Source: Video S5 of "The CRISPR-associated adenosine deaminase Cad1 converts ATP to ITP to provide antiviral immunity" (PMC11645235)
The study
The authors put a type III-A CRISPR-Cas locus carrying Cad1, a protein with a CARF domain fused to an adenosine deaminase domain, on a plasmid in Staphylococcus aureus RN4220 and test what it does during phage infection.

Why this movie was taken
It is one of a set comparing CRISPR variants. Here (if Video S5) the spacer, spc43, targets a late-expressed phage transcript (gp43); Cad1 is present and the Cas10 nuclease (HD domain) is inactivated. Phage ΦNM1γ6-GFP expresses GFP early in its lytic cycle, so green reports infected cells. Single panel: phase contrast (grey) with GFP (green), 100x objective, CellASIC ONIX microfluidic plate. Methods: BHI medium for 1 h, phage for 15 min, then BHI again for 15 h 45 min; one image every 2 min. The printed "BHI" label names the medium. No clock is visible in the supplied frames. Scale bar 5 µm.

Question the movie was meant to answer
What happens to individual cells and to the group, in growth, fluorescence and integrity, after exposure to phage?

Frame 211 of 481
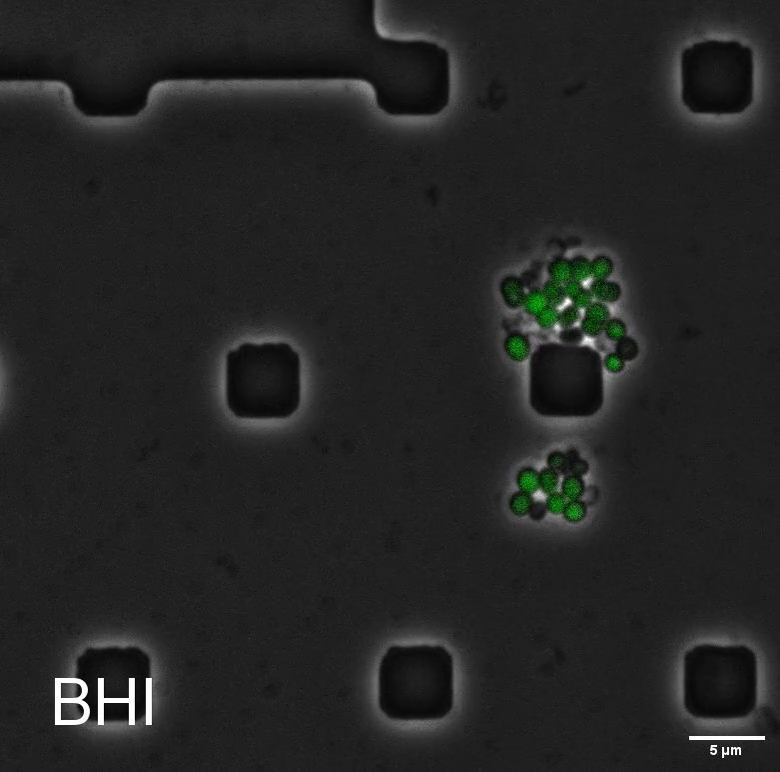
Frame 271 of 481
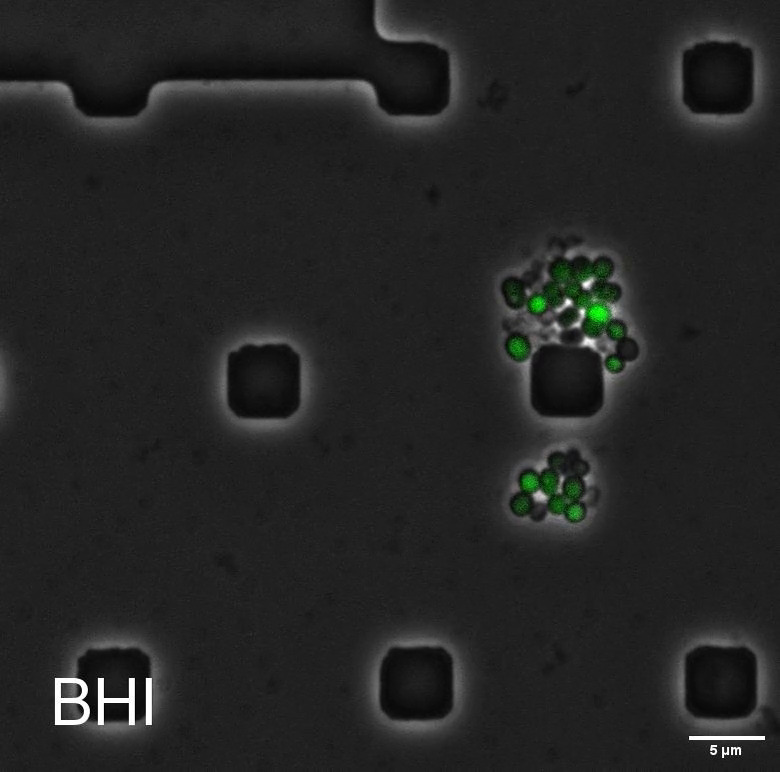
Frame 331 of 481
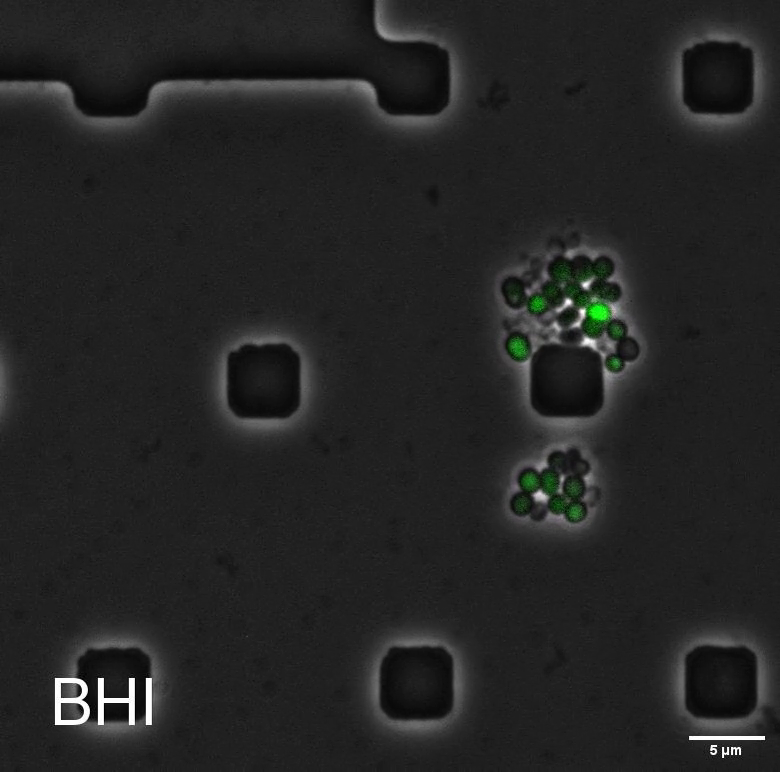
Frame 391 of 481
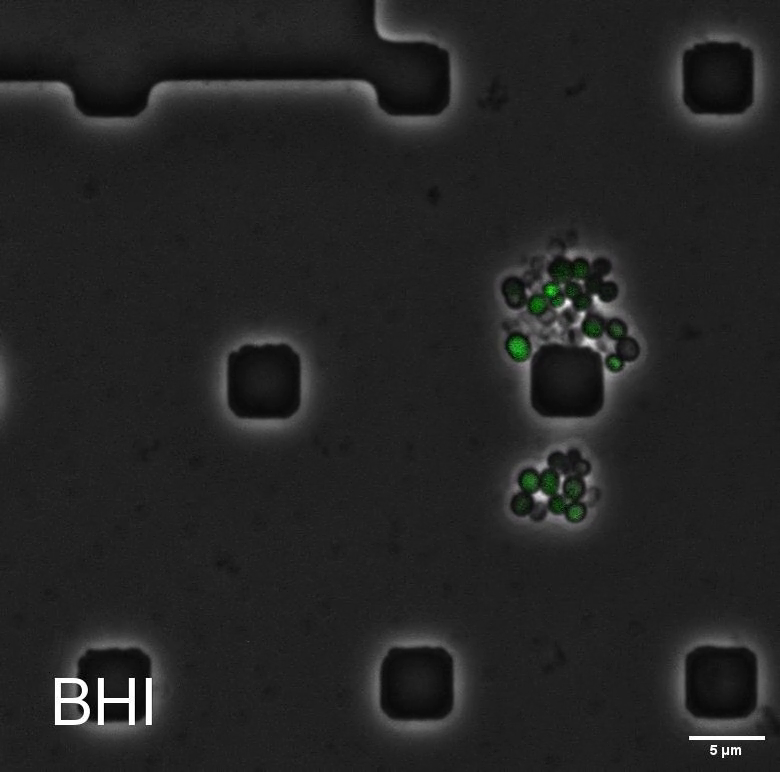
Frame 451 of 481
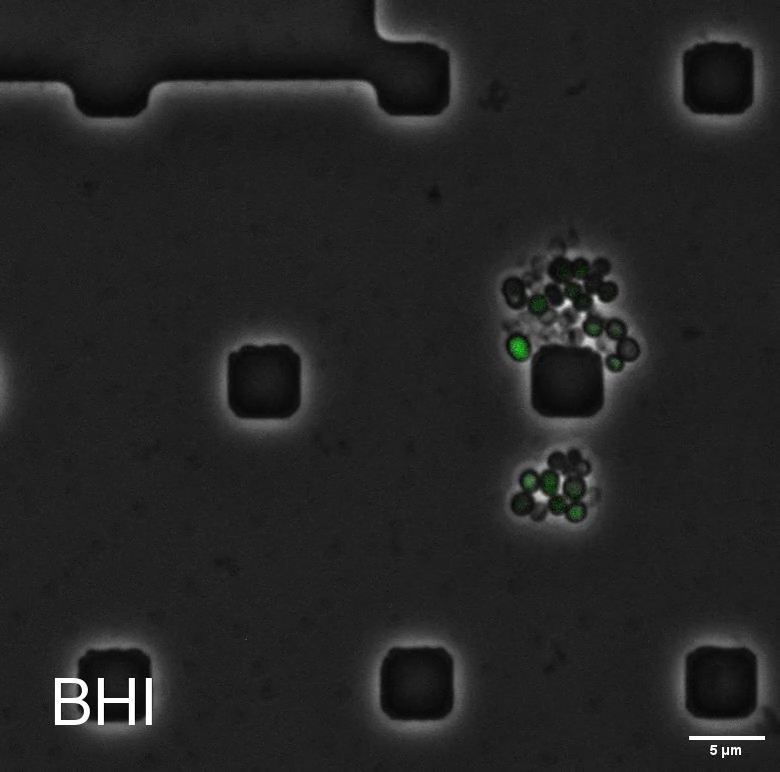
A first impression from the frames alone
One late burst is followed by GFP loss in a nearby stalled cell and breakdown of long-stable corpses. Seen: the very bright upper half of the central-right pair empties between 660 and 662 min (frames 331-332). Within about 10 min an upper-right cell loses its remaining GFP (668-672 min) but keeps a phase-dark body, and nearby upper-right cells are also dark by frame 343. The corpse against the pillar had stayed phase-dark from about 300 min, yet it and the dark body above it degrade between frames 331 and 361. The notes treat these as separate failures. Known: phage endolysins cut peptidoglycan, and a charged membrane and intact wall polymers usually protect bystander Gram-positive cells. Inference: the burst cell had resumed phage expression, so it may have released enough endolysin to attack corpses and energy-starved neighbours. If so, energy depletion would contain phage but sensitise sisters to a single escaper. This is one coincidence in one field, and the neighbours may have been near failure already.

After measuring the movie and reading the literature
One late burst, then nearby failures: link unproven
In one phage-infected bacterial cluster a very bright cell burst and, 8 to 30 minutes later, one fading neighbour lost its fluorescence and two touching dark bodies began to fade, but this followed only one of four late bursts and the timing does not show that the burst was the cause.

No test of cause was possible: there is no permeability dye, lysin-mutant phage or replicate field. The available timing test did not establish a link.

The late burst is real. One saturated green cell empties between frames 331 and 332. An upper-right cell loses its remaining GFP at 335-337 while staying phase-dark. Two touching dark bodies above the pillar begin to brighten together at 346-347, thirty minutes after the burst. Focus, codec refresh and displacement do not explain that step.

The first reading overstates the link. The saturated cell lit its surroundings, so several neighbours drop in green exactly at 332, including a companion that remained intact through the next thirty frames. The leaking cell had already dimmed from 63 to 22 units between frames 200 and 331. The upper dark body was still faintly green, so it was not clearly a corpse.

Only 1 of 4 late bursts in this movie had such followers. Among bodies I selected within 48 px, 3 of 10 changed within thirty frames of the 332 burst, against 0 of 7 after 151 and 0 of 9 after 237, with bodies recurring between lists. After 144 I judged only by eye. Similar failures occur without a listed nearby burst beforehand, at 143, 225, 263, 399, 416, 439 and 462.

Shuffling 11 curated event times gives P=0.19 at 60 px and thirty frames, or 0.38 with the simultaneous pair counted once. Against my reading, a fifteen-frame window gives P=0.02-0.03, or 0.08-0.13 merged; it was chosen after seeing the data. The 3-of-10 contrast is also suggestive. So the data do not exclude an effect that grows with decay.

Other movies are inconclusive. MMC6 showed no abrupt touching-neighbour loss by eye after one late burst. The apparent no-spacer control, MMC3, had one pair of losses twelve frames and 40 px apart, from an unregistered detector, and a pair that dimmed around another burst before lysing later. These go against me, but would not require Cad1 arrest.

Lysin damage to bystanders (PMC9981463) and sensitisation by lost proton motive force (PMC10778630) are established elsewhere. The paper reports some lysis in this condition, and its Figure 7E stops before the burst. It found no ATP fall on Cad1 induction, under different conditions. MMC1.pdf remained unopened.

I judge separate late failures plus glare most likely, about 70%; a lysin effect remains possible but untested.

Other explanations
Endolysin from the burst acting on weakened neighbours (about 12%). For: order, proximity, established principle elsewhere, nominal 15-frame P of 0.02-0.03, and neighbours could be more fragile by 332 than at 151 or 237. Against: the 5 nearest bodies showed no abrupt failure beyond glare while one at 40 px leaked; K1 and K2 waited 30 min and then stepped together; earlier bursts had no measured followers; medium flow should dilute enzyme (inference). Enzyme action was not measured.
Mechanical or other shared local disturbance (about 10%). For: K1 and K2 step in the same interval. Against: no displacement at the burst or at 347.
Focus, codec or display artefact for the 347 step (under 5%): against it, stable pillar sharpness and no comparable step in ten other bodies. Glare explains the drops at exactly 332, not the loss at 335-337.
Energy starvation as sensitiser: untested here. The paper found no fall in ATP on Cad1 induction, under different conditions (uninfected cells, 15 min).

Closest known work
Nearest opened: PMC9981463 (keyword passages): endolysins released from phage-lysed Listeria damage walls of uninfected bystanders. Same: released lysin harming neighbours. Differs: other species, osmoprotective medium, uninfected targets, direct tests. PMC10778630 (keyword passages): collapse of proton motive force sensitises S. aureus to added endolysin Lys11; purified enzyme and ionophores, no CRISPR. PMC11708336 (keyword passages): type III-A arrest with Csm6 and GFP phage; no burst-triggered neighbour failure surfaced. Abstract only: PMC8786859, PMC10808066. Left as new would be only bystander damage among CRISPR-arrested, already infected sisters, which is not demonstrated here. Search limited to four queries.

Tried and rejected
Focus jump, codec refresh and displacement for the 347 step: not supported. Automated phase detector: 95 hits, many edges or noise, so the event list was curated by hand and is subjective. Cross-movie detector: registration failed (zero drift estimated in main and other1; tracking errors or repeats in other3 and other4), so its counts are not used statistically. Results there against my reading: in other1, GFP losses at 291 (749,132) and 303 (766,168), about 40 px and 24 min apart, and at 96 and 127 about 31 px apart; a further loss at 309 lies in a distant cluster. I did not check these pairs frame by frame. They come from the apparent no-spacer control, so would not need Cad1 arrest. Also in other1, after a burst near 223 a pair nearby dims visibly between 215 and 240, then lyses between 270 and 290; some dimming preceded the burst and I did not measure it. In other4 touching cells look intact to 380 after a burst near 285; cells wash away around 400.

